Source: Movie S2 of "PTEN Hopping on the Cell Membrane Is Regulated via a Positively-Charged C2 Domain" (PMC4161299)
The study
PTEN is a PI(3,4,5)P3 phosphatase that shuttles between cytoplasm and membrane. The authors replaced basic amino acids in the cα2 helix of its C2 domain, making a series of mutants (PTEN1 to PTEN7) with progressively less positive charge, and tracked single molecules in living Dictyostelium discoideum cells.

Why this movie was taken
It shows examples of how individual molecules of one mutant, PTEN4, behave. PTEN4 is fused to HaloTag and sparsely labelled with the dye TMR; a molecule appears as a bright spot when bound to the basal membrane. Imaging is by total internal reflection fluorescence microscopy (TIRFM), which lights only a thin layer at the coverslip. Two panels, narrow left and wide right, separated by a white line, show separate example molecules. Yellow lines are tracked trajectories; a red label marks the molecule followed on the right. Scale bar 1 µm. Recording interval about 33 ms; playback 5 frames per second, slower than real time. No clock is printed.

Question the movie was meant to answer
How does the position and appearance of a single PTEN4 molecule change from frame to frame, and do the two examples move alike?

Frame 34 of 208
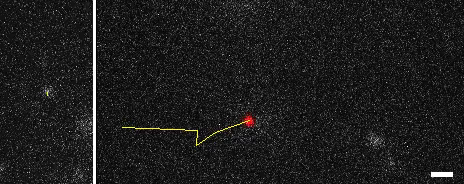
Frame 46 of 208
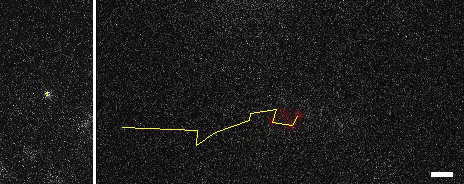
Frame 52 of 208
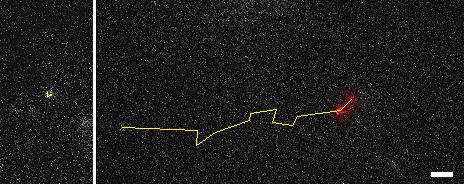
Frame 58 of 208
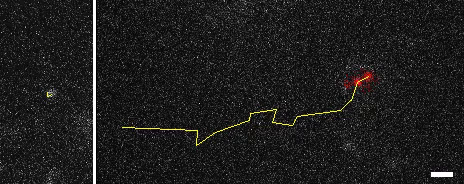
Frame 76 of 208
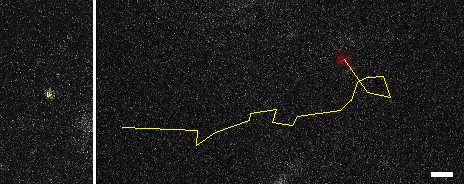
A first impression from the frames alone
The stops are too tight for one uniform fast mobility. Frames show: the molecule stays within about 0.1 µm between consecutive recordings at 30-34 and again at 154-160, with a compact spot throughout each exposure; at 83-89 it shifts only about 0.3 µm. Inference: with the roughly 20 µm²/s implied by the rest of the track, simple two-dimensional diffusion would keep a molecule within 0.1 µm over 33 ms only about 0.4% of the time, so two such stops in about 28 recordings are unlikely. The notes treated a chance short excursion as a near-equal alternative, but this comparison and the compact spots favour a real, brief change of state. PTEN4 probably alternates between loose and firm docking within one visit.

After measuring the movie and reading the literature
A hopping PTEN molecule that sometimes sits still
In one track from a movie made to show PTEN hopping along the cell membrane, the followed spot twice stays put between recordings among micrometre-long moves, which one uniform fast motion does not explain, but the movie cannot prove that all the spots are one molecule.

What cannot be shown comes first: this movie does not prove that the labelled spots are one molecule, and the tests that might have shown it were inconclusive or unfavourable.

PTEN4 is a weakened membrane binder, and this single example was published to show it hopping. The question was whether tight stops in the track rule out one uniform fast mobility.

The stops are there: two in 27 steps of one track. Each recording is repeated about six times, giving 35 real recordings. The spot moves 0.03-0.04 µm between frames 28-33 and 34-39, and about 0.01 µm between 154-159 and 160-165. Paired recordings have independent noise, so these are not copies. The stopped spots are about 0.15 µm in sigma, slightly wider than a stationary neighbour and narrower than the 0.2-0.6 µm clouds. The third claimed stop, at 82-93, shifts 0.31 µm and fades at its first site.

One fast coefficient does not explain the linked track. With motion blur, two short steps occur in 0.5-3.7% of simulated tracks, and a stop with two compact exposures in none of 4,000. The same test finds compact stops at 1 µm²/s. The reader's statistical point holds.

"Loose and firm docking within one visit" is less secure. Split spots and clouds within exposures are the paper's own signs of hopping, and its authors call hopping molecules adsorbed nearby, not bound. Binding alternating with hopping is the better reading, but mechanism is untested here.

Identity is weaker still. Six of 27 steps exceed the authors' 2.0 µm limit, and in seven an unlabelled spot was nearer than the linked one. Two links have gaps near 2.7 µm even between cloud edges. The start site lights up again after the label has gone. When the second stop ends, light does not divide cleanly: 17k becomes about 11k plus 11k in overlapping apertures, and the total rises. Spot width does not track step length, compact recordings are not clustered, and Movie S1 was uninformative.

The main idea is in the source paper: three mobility components, a similar compact-and-cloud succession in Fig. 5D, and reversible switching between bound and hopping states in Fig. 7. Earlier work shows PTEN switching among bound states, and C2 domains stay local and then jump. Left over is return from binding to hopping in one track. Stops would divide an improbable 0.9 s chain into bouts of about 0.23-0.27 s, but wrong links would too. Interest is low.

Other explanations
(1) Several PTEN4 molecules joined into one track: about 60% for at least one link; compatible with real binding at the stops. FOR: 6 of 27 steps above the published 2.0 µm limit, 7 of 27 links with a nearer unlabelled spot; 104 unlabelled detections in 35 recordings; the start site lights up again in yellow-free recordings 30-34 (7-28 units against control 99th percentile 7.6; 1.4-3.1k in the wider aperture, above the control 99th percentile of 1.8k in 3 of 5). AGAINST: some unlabelled spots may be uncoloured parts of the same cloud; the paper's statistics show excess rebinding for PTEN4.
(2) Uniform fast diffusion with a chance return, within a truly single track: under 2%.
(3) Duplicate or frozen frames: under 1%.
(4) Fast phase is loose two-dimensional docking, as the first reader says, not detachment: about 20%. Apparent D of 22 µm²/s is far above the paper's fastest bound state, 0.73 µm²/s, but wrong links would inflate it, and no test here separates the two.

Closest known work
NEAREST: PMC4161299 (source, opened). Same: the same movie, a population-level rejection of one mobility, a similar compact/cloud track in Fig. 5D, and a drawn model with reversible switching between bound and hopping states. Left as new: only the counting of two stops in this one track.
PMC3542079 (opened, passages): PTEN G129E in Dictyostelium switches among three bound mobility states (D 0.04, 0.13, 0.69 µm²/s). Differs: no hopping state, other mutant.
PMC4671060 (opened, passages): C2 domains on bilayers stay local and then jump via bulk excursions. Differs: in vitro, not PTEN.
PMC7048775 (opened, passages): PTEN on bilayers, mobility depends on PI(4,5)P2 and N-terminal basic residues stabilise binding. Differs: passages read did not describe stops in hopping tracks.
PMC6203803, PMC7060040 (not opened, abstracts only): PIP3 control of stable PTEN binding; KRas mobile and immobile states.

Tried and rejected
Repeated frames as the cause (rejected). Uniform diffusion with blur (rejected). Light conservation at the end of stop B as proof of one molecule: not supported, 17.3k becomes about 11k plus about 11k with overlapping apertures, total red rises. Width against step length: none (rho 0.12, p 0.55). Clustering of compact recordings: four pairs, p 0.20. Total red light as identity test: CV 0.47. Movie S1 vanish/reappear test: not specific to PTEN4 and dominated by dense detections. Checks failed and were rerun as; the model numbers in a check are invalid (undefined values) and were replaced by a check. Not run: hidden Markov fits over many PTEN4 tracks and the N-terminal mutant, because neither raw tracks nor that mutant are available here.

